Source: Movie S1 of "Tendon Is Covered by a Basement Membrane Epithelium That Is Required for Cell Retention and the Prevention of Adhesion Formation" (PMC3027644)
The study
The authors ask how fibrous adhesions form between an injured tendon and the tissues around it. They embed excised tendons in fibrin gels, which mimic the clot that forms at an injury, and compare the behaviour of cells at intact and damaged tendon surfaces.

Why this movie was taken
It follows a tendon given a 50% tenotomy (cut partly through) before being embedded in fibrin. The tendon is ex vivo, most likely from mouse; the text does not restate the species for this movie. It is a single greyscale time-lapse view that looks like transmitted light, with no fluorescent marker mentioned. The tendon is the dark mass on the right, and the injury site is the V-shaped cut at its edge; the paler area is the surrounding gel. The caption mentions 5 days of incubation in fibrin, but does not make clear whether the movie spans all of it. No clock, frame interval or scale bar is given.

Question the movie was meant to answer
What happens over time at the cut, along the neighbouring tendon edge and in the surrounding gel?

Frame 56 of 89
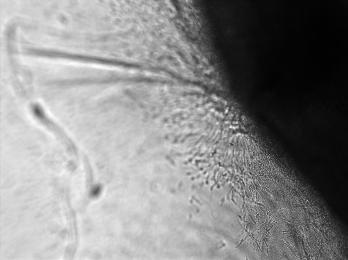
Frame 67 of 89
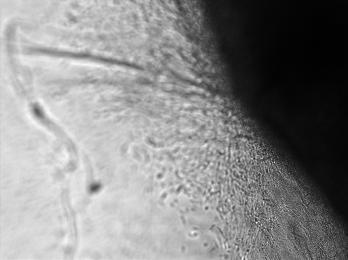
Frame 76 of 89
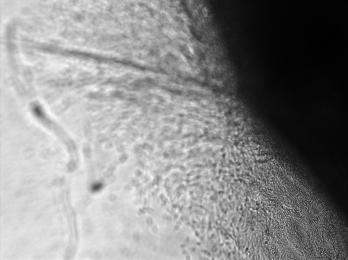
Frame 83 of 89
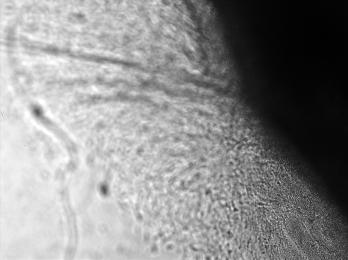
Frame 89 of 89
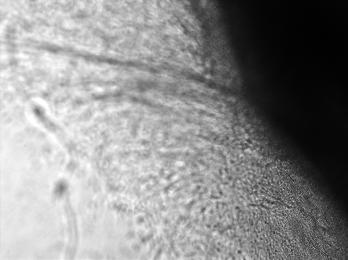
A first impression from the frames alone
Dispersed cells reorganise into converging cords between the wound and the anchored strands. Seen: a sheet of short cells resolves into long parallel streams and then dense bands converging on the tendon near the wound, while cells farther down stay short and wavy. Established: fibroblasts align along tensed matrix and can bundle it. Inference: the cords could be the first mechanical template of a fibrous adhesion, placed by where the gel has fixed anchors rather than by the wound alone. Contact guidance along fine strands already present is the main alternative, and a brightness step near 81 may sharpen the bands.

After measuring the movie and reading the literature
One dark band forms beside old strands
After cells leave a cut tendon and spread through a clot-like gel, one lasting dark band (the only one seen, in the only movie) builds up beside strands that were there from the start, partly over an old faint mark, though a second, equally clear mark faded instead.

What cannot be tested comes first. There is one unlabelled movie in one focal plane, with no clock, no scale and no control. Force, composition and replication are out of reach, so the cause of what follows is unknown.

A partly cut tendon sits in fibrin and its cells spread into the gel beneath two long strands. The first reader saw the sheet reorganise into cords converging between the wound and outer, anchored strands.

One band is real. Of three late bands, one is new. From about frame 70 its contrast rises from 1.5, 8.8 and 1.7 per cent (outer, middle, wound-side thirds, before cells) to 21, 23 and 20 per cent; shifted paths do not rise. A path search gives 8.2 rising to 21.9, against 4.9-8.9 in control zones. The pattern lasts for eight frames while cell texture elsewhere reshuffles. A brightness step at frame 81 comes after the rise begins, though it may affect the apparent timing of the wound-side part.

The larger story fails. Two of three bands are strands visible in frame 1, and they fade slightly. The new one does not close on them toward the wound. Texture already pointed outward from the wound at frames 55-60. Alignment parallel to the strand did rise after frame 81, a point in the reader's favour. The outer strand is not a proven anchor: the dark end of it moves, finally by over 30 px.

My own first explanation, cells gathering on old marks, also had to be narrowed. The middle of the band covers an old mark that strengthened, but the other clear mark, directly in the path of the cells, faded: 1 of 2. With a looser threshold it is 3 of 6. Early and late patches stop correlating.

Timing is the part worth keeping. Three of three bins at x88-104 switched on at frames 69-73, as cells arrived or soon before or after. Five of five wound-side bins switched on only at 77-83, though cells had been there since frames 46-59. The two outermost bins were late too, at 82-85. Being filled with cells was not enough to make a band. Strands shifted sideways by 5-7 px, which fits gel traction or tendon movement.

The paper reports only cell exit, and none of its seven figures shows this. Fibroblasts following and bundling fibrin is established. This is one modest case of a known kind; a link to adhesions is untested.

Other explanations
(a) Cord under tension between wound and fixed outer anchors (first reader): FOR, persistent band, gel strain. AGAINST, anchor not shown: the dark end of the outer strand moves from about (95,187) to (106,183) and then, in successive frames 85-87, from x98 to x83 to x62, so this end is mobile; the other end of the strand stays within about 1-2 px. The band does not visibly end on it. About 0.15.
(b) An out-of-focus pre-existing fibre brought into focus as the gel deforms: FOR, faint early mark, moving gel, one optical plane. AGAINST, neighbouring strands lose contrast meanwhile and growth is staged along the length. About 0.2; not excluded.
(c) Illumination step at 81: real, but band growth starts at about 70. About 0.05 for the band, higher for the exact wound-side onset.
(d) Chance grouping of crowded cells: AGAINST, control zones 4.9-8.9 against 21.9 and eight-frame persistence. About 0.05.

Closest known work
Nearest opened: PMC4739727 (passages). Fibroblast explants on fibrin; migration is farther between explants than elsewhere, attributed to fibre alignment along tension and contact guidance. Same: cells leaving a cluster into fibrin in an oriented way. Different: dermal cells, explant pairs, defined gel edges, with measured beads. Left as new: only a single descriptive example at a tendon cut, with wound-side parts of the band consolidating long after cells arrived.
PMC2711623 (opened in passages): cells strain-stiffen fibrin, bundle fibres and orient neighbours hundreds of microns away. Same: likely mechanism. Different: sparse cells, no wound.
PMC10264358 (opened in passages): ex vivo chick tendon wounds fill with cells and matrix; no fibrin gel or cords in the passages read.
PMC3485556, PMC3611595 (search abstracts only): tendon-type cells form aligned tissue in fixed-length fibrin gels.
PMC3027644 (opened): source, cell exit only.

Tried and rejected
Illumination step as the cause; camera drift (under 0.9 px between frames); sheet-to-stream switch at 71; three cords converging; exact overprint of old structure; a general rule that old marks become bands (1 of 2 clear marks); 'wound-side last' narrowed, since the outermost 2 bins are as late. A check gave no output and was redone as a check. Checks used RGB arrays: the picture was clipped and the kymograph failed, so both were redone in grey; coherence values are unaffected because the channels are identical.

